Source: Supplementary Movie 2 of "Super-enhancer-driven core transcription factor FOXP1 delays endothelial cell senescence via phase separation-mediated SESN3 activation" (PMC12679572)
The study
The authors examine how gene regulation changes as human endothelial cells age in culture, and test what FOXP1 does in this process, including how the protein is organised inside cells.

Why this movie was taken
It is a fluorescence recovery after photobleaching (FRAP) assay on EGFP-FOXP1 spots, which the authors call droplets. It appears to match the figure using HUVECs-SV40 (immortalised human umbilical vein endothelial cells) transiently expressing EGFP-FOXP1; the methods also mention HEK293T cells for FRAP. Green is EGFP fused to FOXP1. Single-channel, single-panel live confocal imaging (Leica SP8, 488 nm). The white circle presumably marks the bleached region. According to the methods, one control image is taken, the selected area is bleached at 100% laser power for 5 s, then followed for 60 s. No clock is printed and the frame interval is not stated. Scale bar 10 µm.

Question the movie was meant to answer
How does the EGFP-FOXP1 signal in the targeted spot behave over time after bleaching, compared with spots that were not targeted?

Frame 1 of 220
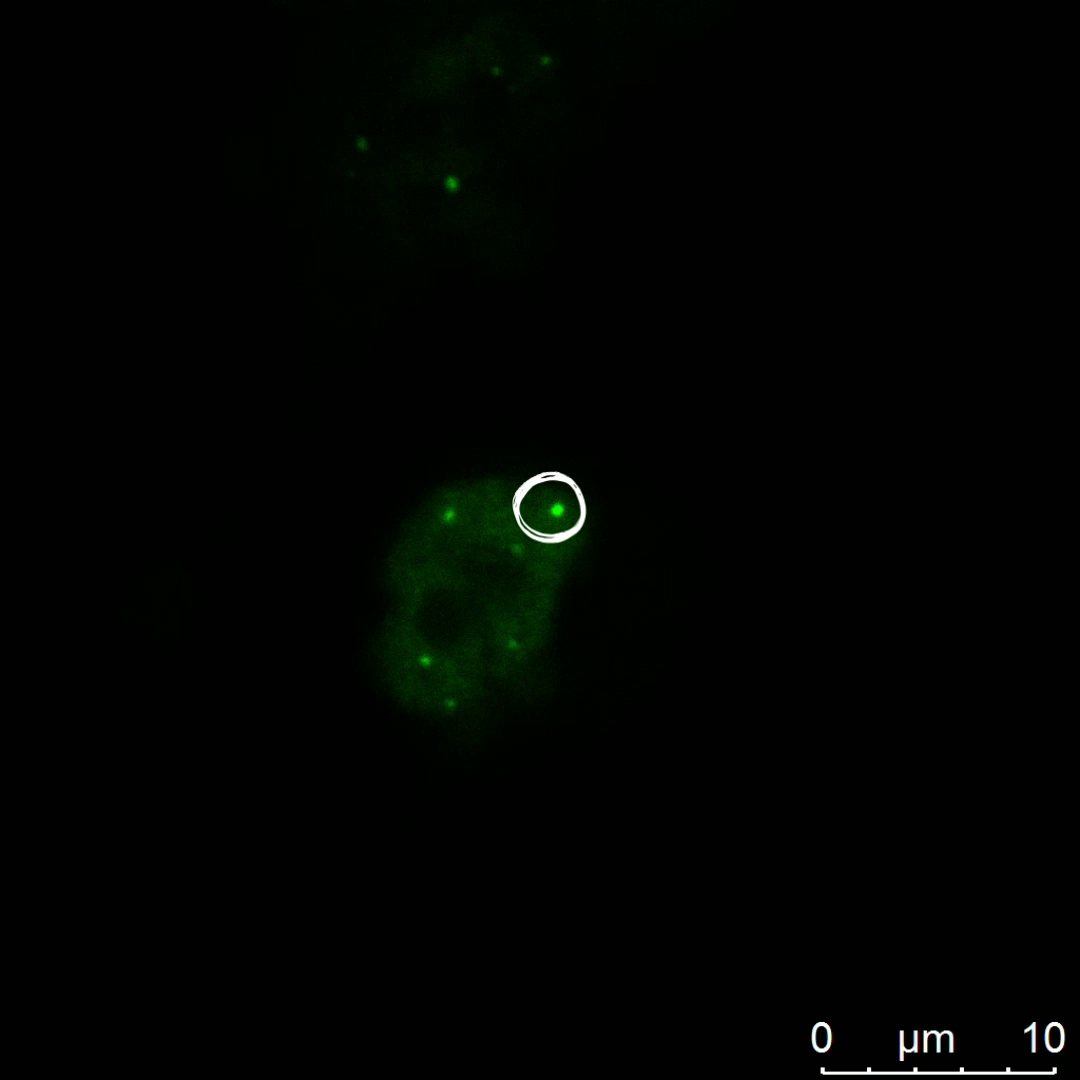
FOXP1 is a forkhead transcription factor that works in the nucleus, where it binds DNA, dimerises through a leucine zipper and mainly represses genes. In this cell EGFP-FOXP1 sits in two pools: a dilute pool filling what must be the nucleus, about 8 by 11 µm, and a handful of compact foci well under 1 µm across. The protein is depleted from rounded areas inside, probably nucleoli, which fits a factor that partitions with the chromatin-rich nucleoplasm. A neighbouring, much dimmer nucleus also has foci, so they form even where the visible dilute pool is faint, although that nucleus may lie partly out of focus.

The foci could be liquid-like condensates held by weak multivalent contacts, clusters bound to particular chromatin sites, or aggregates promoted by overexpression; a still image cannot separate these. Bleaching destroys fluorescence without removing protein, so any return of signal must come from unbleached molecules moving in, mostly from the nucleoplasm, while bleached ones leave. A fixed aggregate would stay dark.

The system appears to be in its pre-bleach state: the circled focus near the nuclear edge is the brightest in the cell, and the untargeted foci provide the internal control for drift and acquisition fading.

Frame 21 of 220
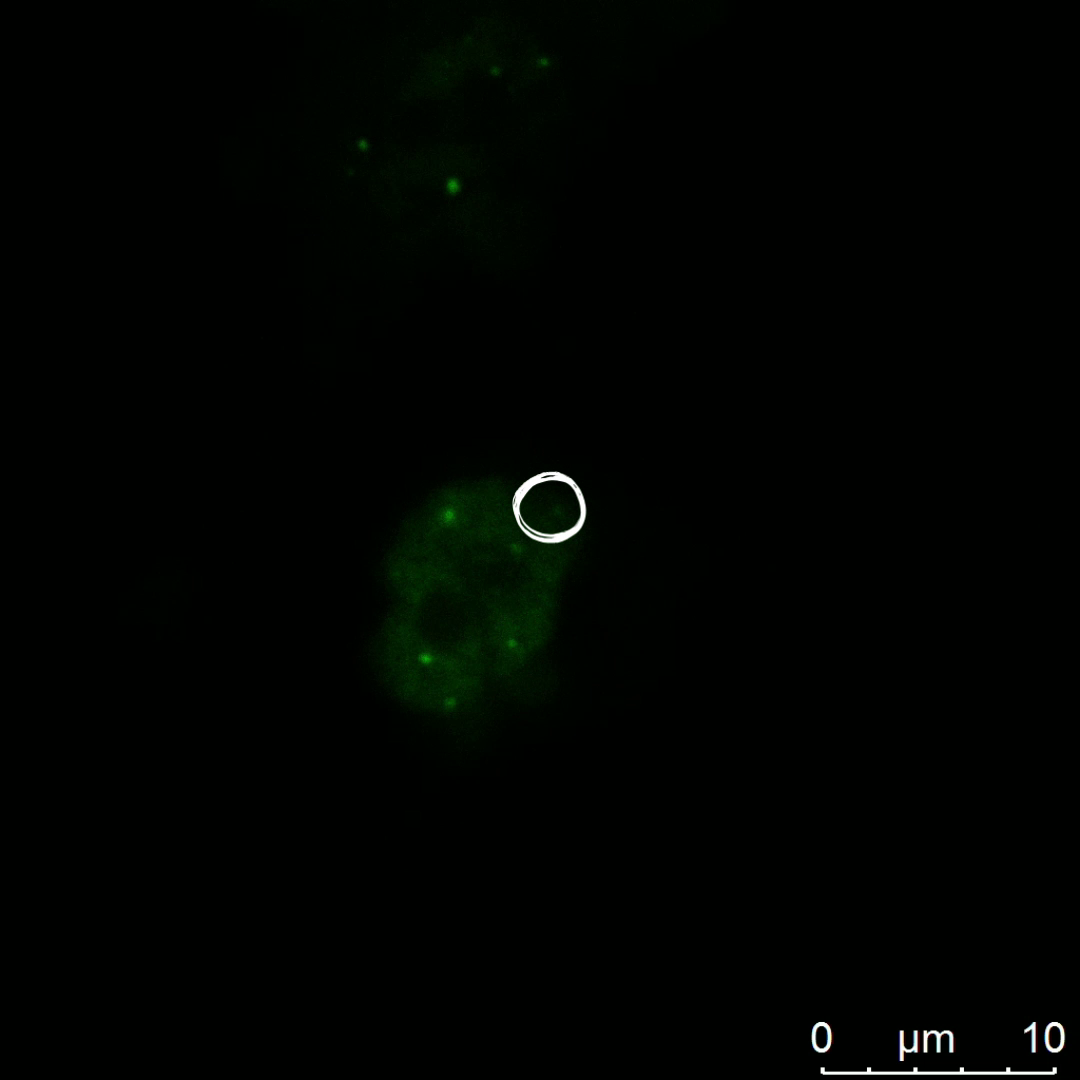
The bleach has switched off most of the EGFP on the FOXP1 in the targeted focus. Only a very faint spot remains at its original position, with about 7% of its former excess over the nucleoplasm. The two untargeted foci in the far half of this nucleus that are most remote from a nuclear end keep nearly all their signal, as do those of the neighbouring nucleus, so drift or general fading is not the main cause. The loss does not mean the focus dissolved: dark FOXP1 is probably still there. The faint spot could be incompletely bleached protein or the first unbleached molecules arriving.

The loss is graded rather than confined to the circle. The dilute FOXP1 inside it is down to about 40% of its earlier level, 2–3 µm away it is at about 64%, and beyond 6 µm it is almost unchanged. The faint focus 2.3 µm away loses nearly a third of its excess and the next nearest about a quarter. Stray bleaching light and exchange of dark molecules during the 5 s bleach could both produce this. This is the first image after the bleach, and the bleached pool has not mixed with the rest. A freely diffusing protein this size would be expected to even out over a few micrometres within seconds, so transient chromatin binding may be slowing FOXP1. Refilling of the focus may be limited by this depleted surrounding supply as well as by exchange at the focus itself.

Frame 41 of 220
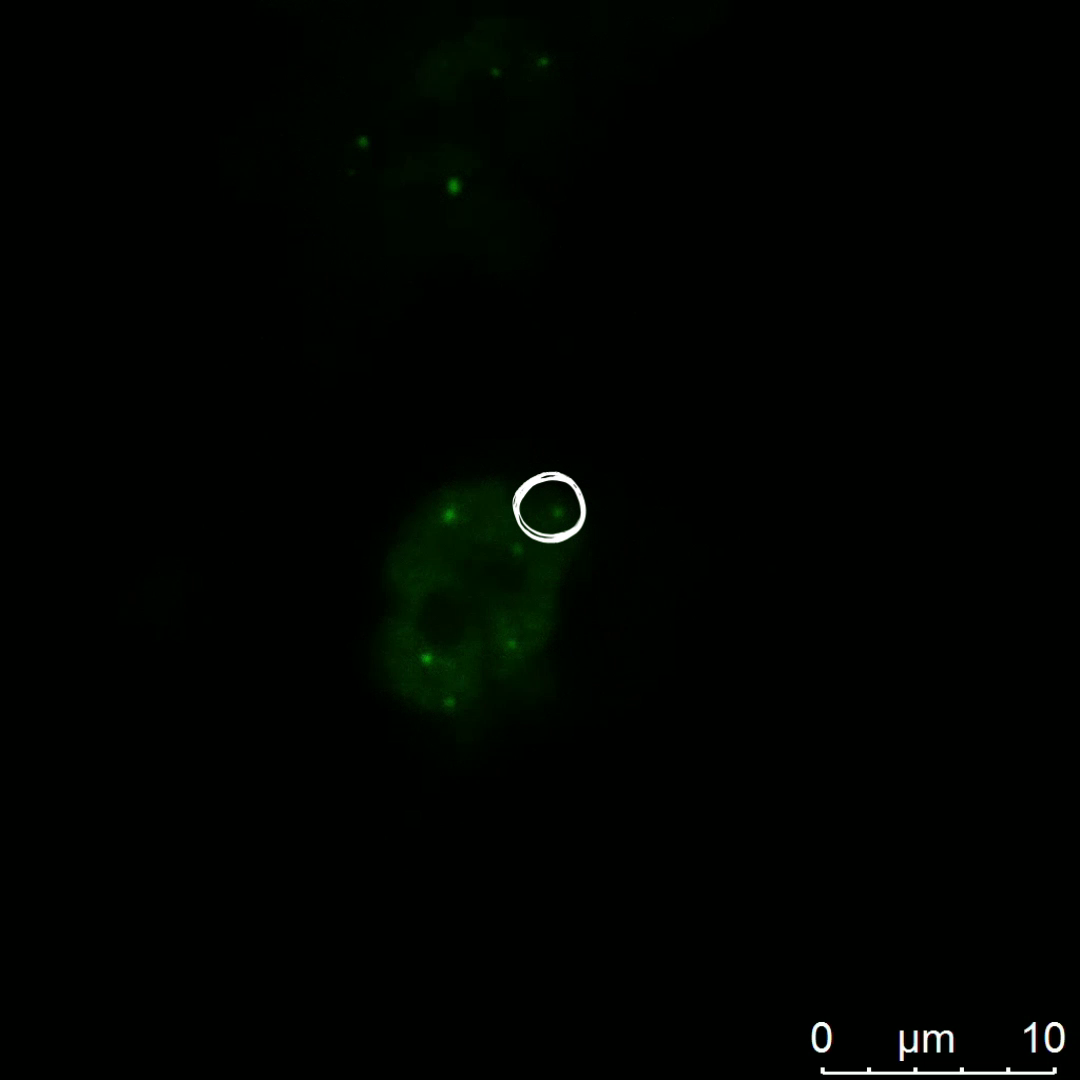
FOXP1 is exchanging into the bleached focus: the spot has brightened steadily at its original position and now stands clearly above its surroundings, about as bright as the faint untargeted focus just outside the circle. It remains well below its own pre-bleach level and the brightest untargeted foci. Those foci have not brightened in parallel, so a focus shift or gain change is unlikely, although spontaneous EGFP recovery could add a little.

No other focus moved in or fused, so the unbleached FOXP1 most likely came from the dilute nucleoplasmic pool. That pool is still dim within the circle, yet the focus concentrates what reaches it, so its binding sites or scaffold probably survived the bleach while individual molecules turned over. This argues against a wholly frozen aggregate. It does not prove a liquid droplet, because FOXP1 cycling on and off clustered chromatin sites would recover in the same way.

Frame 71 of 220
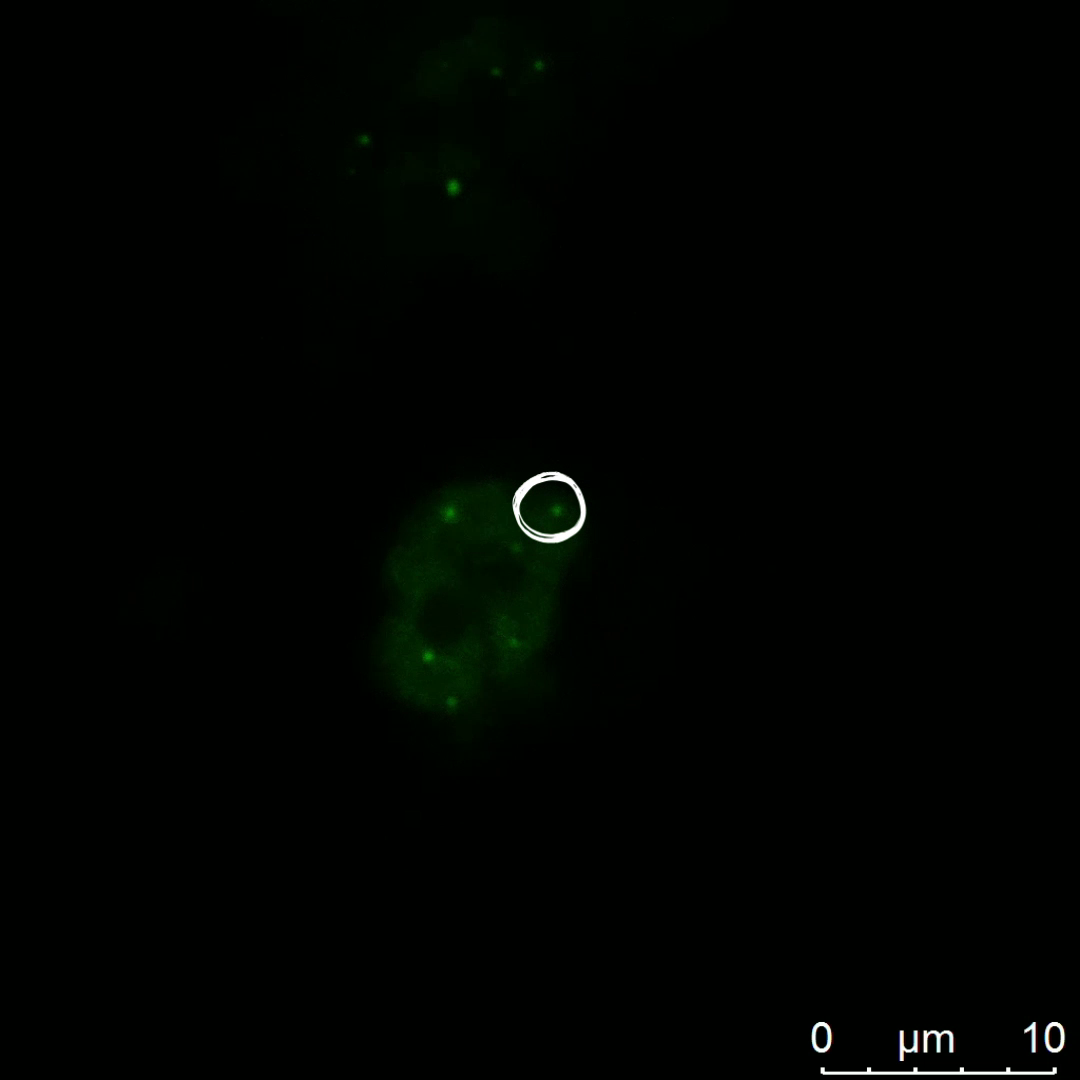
FOXP1 keeps exchanging into the bleached focus, but the net gain is smaller than in the previous interval: the focus brightens from about 20% to 25% of its original excess over the nucleoplasm, with little further change toward the end. It now clearly outshines the faint untargeted focus just outside the circle, while staying below the two brightest untargeted foci and far below its own starting level. Slowing is expected as the readily exchanged molecules inside are replaced, leaving a more slowly exchanging fraction to hold it back.

Most untargeted foci in this nucleus, including that faint neighbour, have dimmed by roughly 10–20%, so a gain or focus change favouring all foci cannot explain the rise. Foci in the neighbouring nucleus, which shares no FOXP1 pool with this one, dim by about 5%, so acquisition fading probably contributes. Dark FOXP1 exchanging into the foci or slight axial movement could add the rest.

The dilute pool within the circle is itself refilling, from about 47% to 55% of its original level, while nucleoplasm 3–6 µm away loses a little. Bright and dark FOXP1 are therefore mixing across the nucleus, but slowly, and local supply may still limit the focus. The focus has stayed compact and in place, compatible with either a condensate or chromatin-bound cluster.

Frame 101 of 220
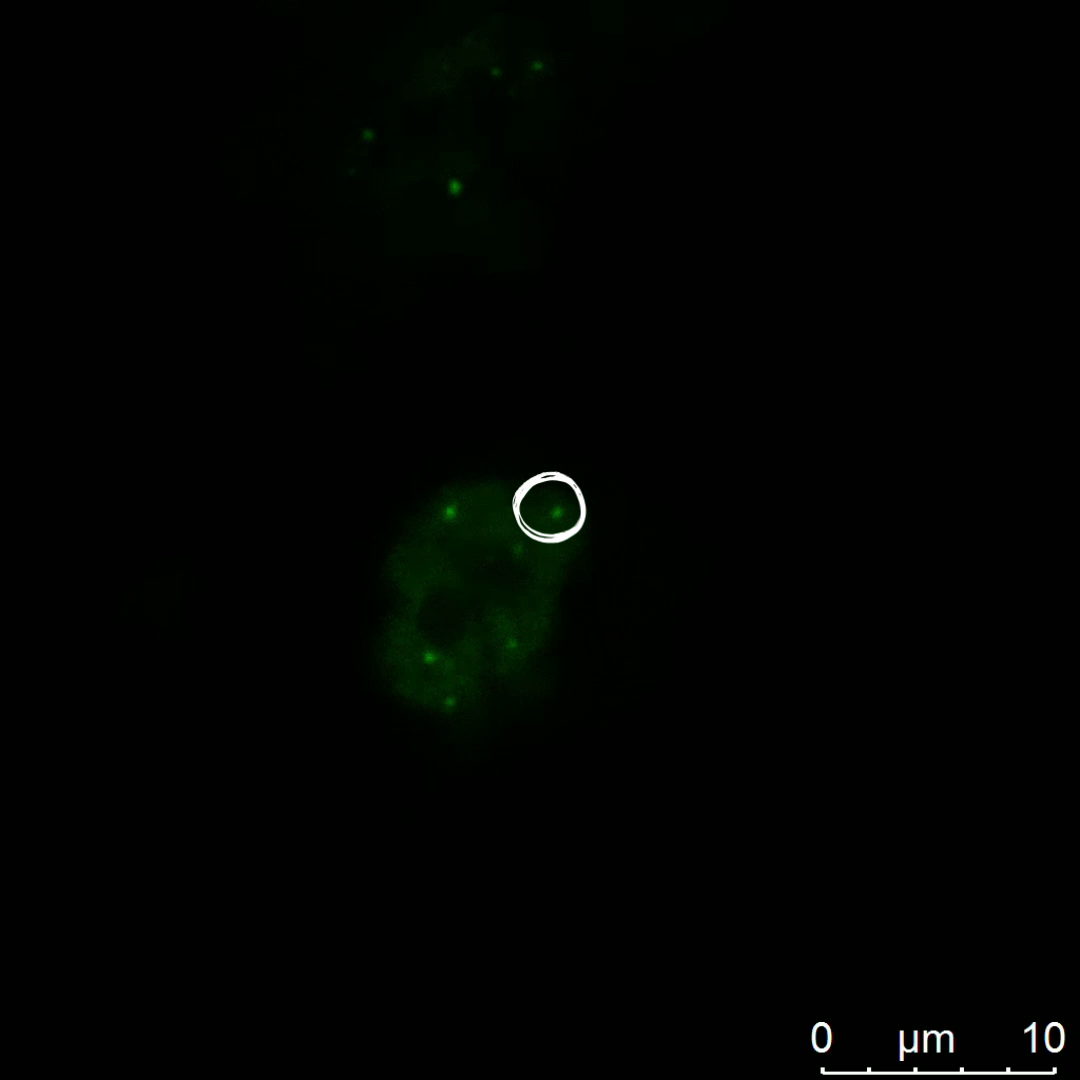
FOXP1 exchange at the bleached focus is not yet in balance. The focus gains about as much over this interval as over the last, rising from roughly 25% to 30% of its original excess over the nucleoplasm, and now outshines the weaker untargeted foci while remaining below the two brightest and far below its own starting level. Some of this gain may not be exchange: a few untargeted foci in the same nucleus also look slightly brighter or sharper, as a small axial shift would produce. The foci of the neighbouring nucleus do not rebound, and on average dim slightly further, so acquisition fading remains a likely background loss and would make the exchange look smaller than it is.

The dilute pool around the focus also creeps up, to just under 60% of its former level, as the nucleoplasm several micrometres away loses a little more, so the bleached zone is still mixing with the rest of the nucleus. The faint focus just outside the circle stays dim, so the targeted site still concentrates more FOXP1 than that neighbour, as it did before bleaching.

The foci keep their identities, with no fusion or splitting. They shift by no more than a few tenths of a micrometre, which suggests constrained motion, perhaps through chromatin tethering, though condensates embedded in chromatin would move similarly.

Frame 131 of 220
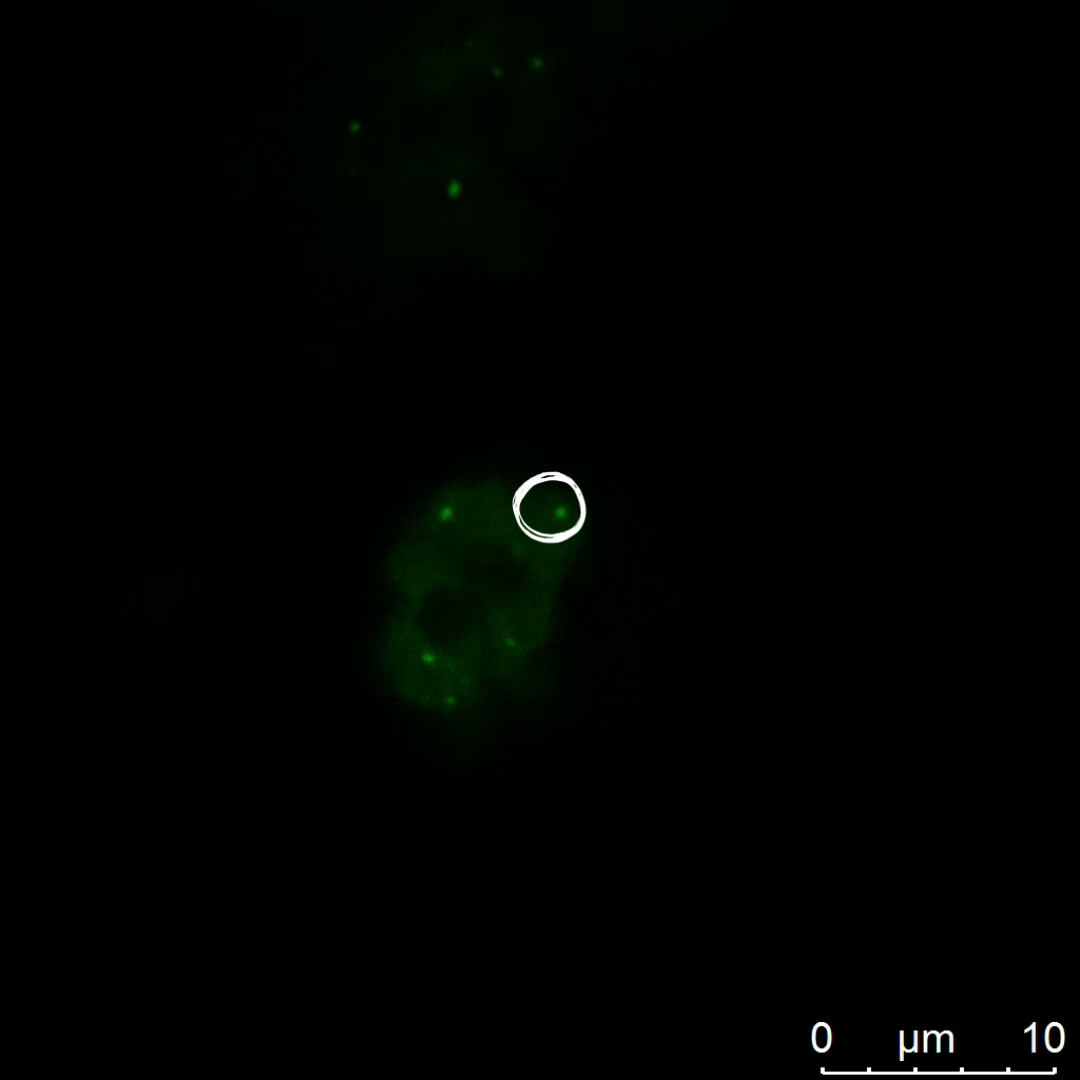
FOXP1 exchange continues to bring a net gain to the bleached focus, from about 30% to 35% of its original excess over the nucleoplasm. It is now nearly as bright as the brightest untargeted focus in its nucleus, though that focus has itself lost about a fifth since before the bleach. Every untargeted focus in this nucleus dims over the interval: slightly in the two brightest, by about a fifth in two others, and by about a third in the faint focus just outside the circle, which has almost faded into the nucleoplasm. A general brightness increase therefore cannot explain the gain. The dimming probably combines slow acquisition fading, also seen in the neighbouring nucleus, with dark FOXP1 exchanging in from the bleached zone; axial movement may add to it in the faintest foci.

The foci are moving relative to one another: the targeted one has shifted about 0.2 µm toward the nuclear edge, while the focus across the nucleus moved similarly the other way, so stage drift alone is excluded. In the neighbouring nucleus, one focus travelled roughly 0.6 µm while the others barely moved, indicating looser confinement there than I suggested earlier. Local chromatin motion or nuclear deformation could carry them; neither distinguishes condensates from chromatin-bound clusters.

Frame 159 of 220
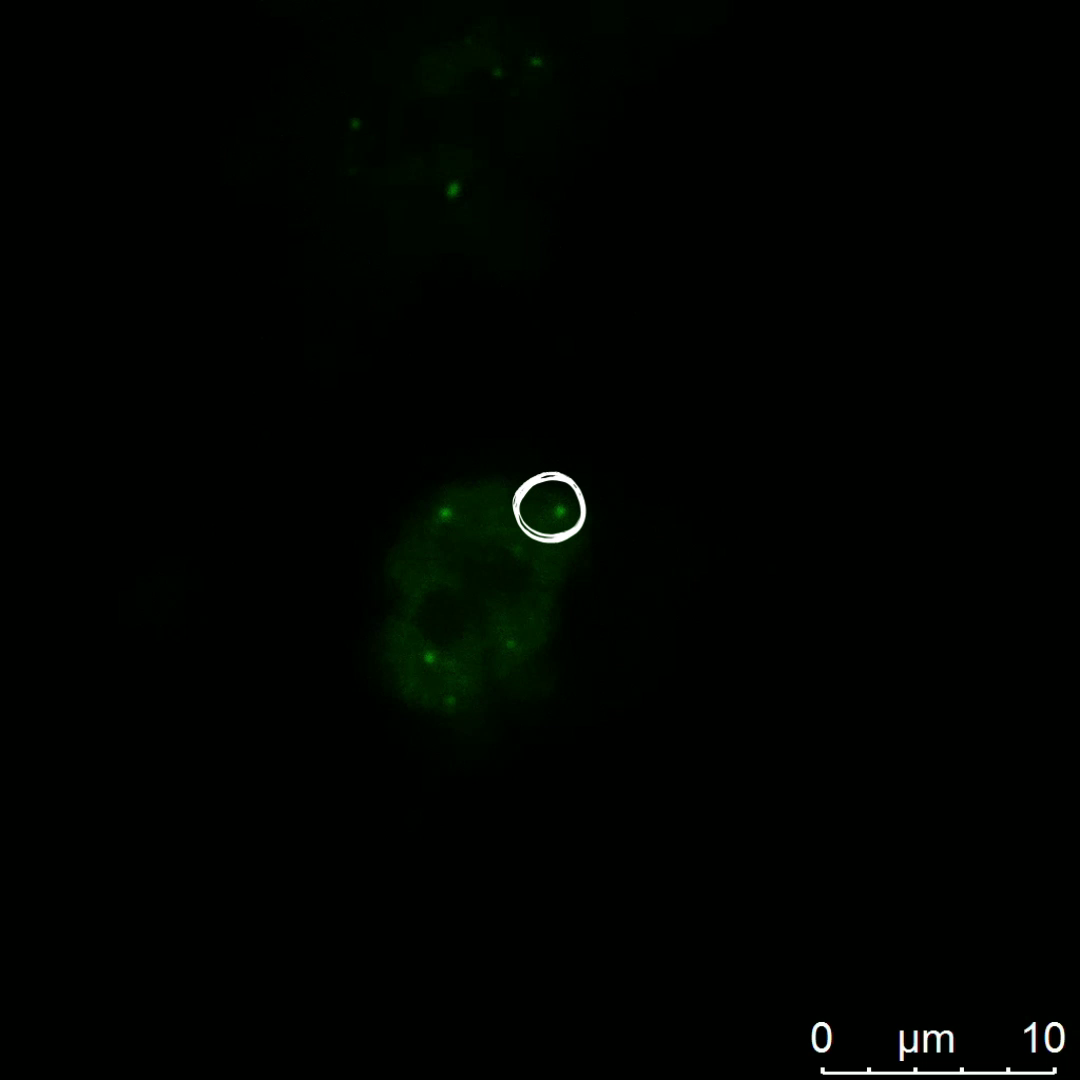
FOXP1 in the bleached focus has reached an approximate plateau, after a last small gain. Its signal varies little between the last few images and now matches the brightest untargeted focus, which has itself dimmed since the bleach. The targeted focus nevertheless holds only a little over a third of its own original excess over the nucleoplasm. The untargeted foci are roughly steady over this interval, but they and the foci of the neighbouring nucleus have lost about a fifth on average since the first image after the bleach, so gradual acquisition fading may offset some continued recovery.

A plateau does not mean exchange has stopped, since molecules can keep swapping without changing the signal. If all FOXP1 in the focus swapped freely, the focus should recover to about the same fraction as its surroundings. The dilute pool within the circle has returned to about 62% of its original level, clearly more than the focus. Loss of fluorescent FOXP1 from the supply therefore accounts for only part of the shortfall; the rest may be slowly exchanging protein, or a focus that has become smaller or shifted axially.

All foci remain separate and most move only about 0.1 µm, including the one in the neighbouring nucleus that travelled farther earlier, so that larger movement was not sustained.

